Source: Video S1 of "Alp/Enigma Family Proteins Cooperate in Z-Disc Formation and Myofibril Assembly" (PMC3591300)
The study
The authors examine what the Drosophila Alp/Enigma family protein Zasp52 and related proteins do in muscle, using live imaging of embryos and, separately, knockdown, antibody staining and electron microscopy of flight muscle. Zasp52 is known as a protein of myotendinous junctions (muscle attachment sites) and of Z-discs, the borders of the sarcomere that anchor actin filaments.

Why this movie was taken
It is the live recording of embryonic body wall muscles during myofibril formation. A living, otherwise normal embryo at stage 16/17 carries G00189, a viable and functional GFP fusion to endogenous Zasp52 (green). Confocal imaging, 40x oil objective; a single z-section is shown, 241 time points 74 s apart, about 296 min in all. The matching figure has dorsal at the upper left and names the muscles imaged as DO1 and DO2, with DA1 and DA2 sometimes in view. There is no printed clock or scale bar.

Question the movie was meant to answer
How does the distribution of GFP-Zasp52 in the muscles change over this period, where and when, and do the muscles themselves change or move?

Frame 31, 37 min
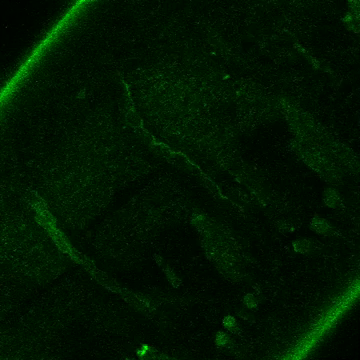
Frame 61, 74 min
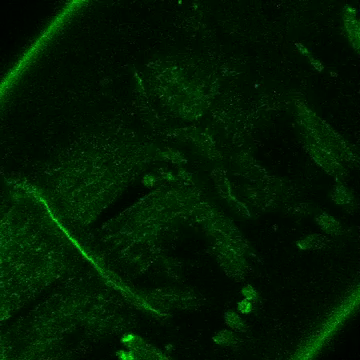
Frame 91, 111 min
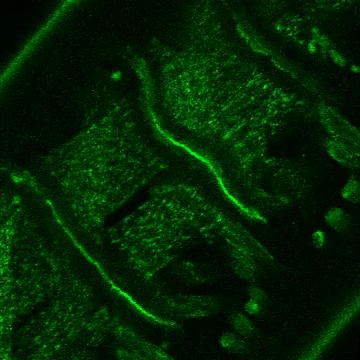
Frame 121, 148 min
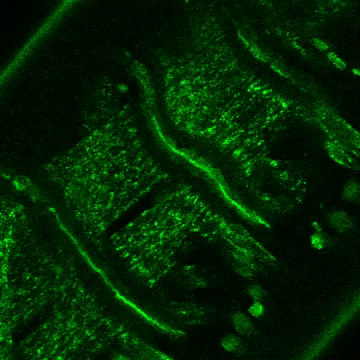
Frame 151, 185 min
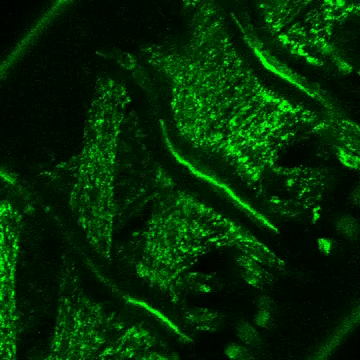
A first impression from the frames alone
The border structure changes form: thin zigzag, then rounded loops, then paired rows of straight dashes enclosing boxes. Seen: the early fainter, probably shallower views show one thin jagged line (25-42 min). At 84 min it has rounded loops, at 134-143 min it is a scalloped band, and from 178 min it is two separated rows of straight dashes, with boxes clear by 244-259 min. Depth accounts for switching between line and boxes within minutes, but I find no straight paired dashes in the sampled early shallow views. Inference: a row of tendon or other epidermal cells may be widening and moving Zasp52 from a whole outline to the two faces across the body axis, as might happen when load builds up. Alternative: the plane drifts slowly outward, giving different depths at different stages.

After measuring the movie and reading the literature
Muscle attachment row looks different with depth, perhaps age
In one fly embryo, one of two muscle-attachment rows measured seems to turn from a thin zigzag line into a chain of boxes, but the other row has its full width from the start, and a line-or-boxes difference with focal depth is already known, so a true change with age is unproven.

What cannot be tested comes first: the recording had seven z-sections per time point, but only one is published, so the depth of the row in the tissue is unknown. There is one embryo, no tendon or membrane marker, and no change of load.

The middle segment-border row does look different with time: thin zigzag, loops, scalloped band, then rows of dashes enclosing boxes. At similar eggshell separation its width rose from 6.3 px in frames 20-37 to 11.3 px in frames 110-118, then stayed at 9.4-10.5 px, and positions with two edges rose from 0.04 to 0.35. Late frames degraded to early contrast and noise kept their double edges. A second, automatic measurement agreed on width: 0 of 48 frames from 5 to 57 exceeded 9 px at any separation, while frames 62-78 averaged 9.4 px at separation 566-578. It did not reproduce the rise in paired edges, and it stops before the box stage.

The neighbouring row disagrees. In the same frames the left border is already 11-12 px wide at the start, has hollow cell-sized outlines at frames 18 and 46, and by frame 59 a box with a straight one-sided edge. Its alignment of signal with the row does not change (0.65 and 0.70), whereas the middle row's rises between loop and box stages. Four late left-row frames do show more paired edges, others do not. So the sequence holds in 1 of 2 rows and is not a general stage.

Depth is a known cause of such switching. Fig 1B shows the attachment at 122 min as a broad band at the surface and a bright line 1 µm deeper. PMC5413901 states that the same dorsal site appears as separate tendon-cell attachments in superficial planes and a continuous line in deeper ones. After frame 61 middle-row width also falls strongly with depth. Yet before frame 58 it does not, and the through-scan of frames 45-51 shows no clear boxes. Depth alone therefore needs an added assumption: that tissue moved relative to the shell, or that the two rows lie at different depths.

I put depth and visibility at about 55%, and true maturation of this one row at about 35%. Tendon cells widening under load is an untested cause. The paper prints these forms in Fig 1A but does not discuss them. What is already known is the depth rule; a change with age is all that could be new.

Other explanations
1. True maturation of the middle row. FOR: matched-separation width in two measurements; early thinness independent of separation; straighter outer edges between loop and box stages. AGAINST: left row shows no widening and no change in alignment; paired-edge rise not reproduced up to frame 108. About 35%, for this row only.
2. Loss of a weak second edge against bright muscle cytoplasm. FOR: a faint band beside the zigzag in frames 46-57. AGAINST: late frames degraded to early signal keep their double edges, though a second edge much weaker than the first could still be missed. About 10% as the sole cause.
3. Stretching by contraction or load, as the cause of rival 1. FOR: first contractions at about 55 min by the paper, near the broadening. AGAINST: no width change in the left row; load never altered. Untested, under 10%.
4. Compression, saturation or splicing. Row forms persist across many separate frames. Unlikely.

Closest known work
PMC5413901 (opened), the nearest: same dorsal attachment site in live late embryos with tagged adhesion proteins; says focal plane decides between separate tendon-cell attachments and a continuous line; protein levels, but not attachment area, respond to contraction. Left as new: only a possible change of the row's form with age, in one row, unproven.
PMC10112930 (opened at passages): Zasp52 in epithelial actomyosin cables and junctions, so epidermal Zasp52 is established; other tissue and stage.
PMC12045603 (opened at passages): segment-border attachments join two muscles and a tendon cell; tendon cells stretch in form3 mutants; larvae, no Zasp52 passage found.
PMC9751615, PMC10151533, PMC6453563: opened at passages; background on Zasp52, tendons and Talin. Not opened: PMC6127725, PMC6092120. PMC2373487 (Jani and Schöck 2007, id from memory) not available.

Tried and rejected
Automatic ridge tracking of the whole movie locked onto Z-disc rows and blobs; it was kept only for frames 5-57 and 62-108 with the failed frames left out, and later frames used hand-guided windows. Ridge wobble is not used, because late values include jumps between edges. The orientation test of a check used a library function whose axis order I could not trust; only the rewritten test of a check, checked on synthetic lines, is used. Load as a cause could not be tested.

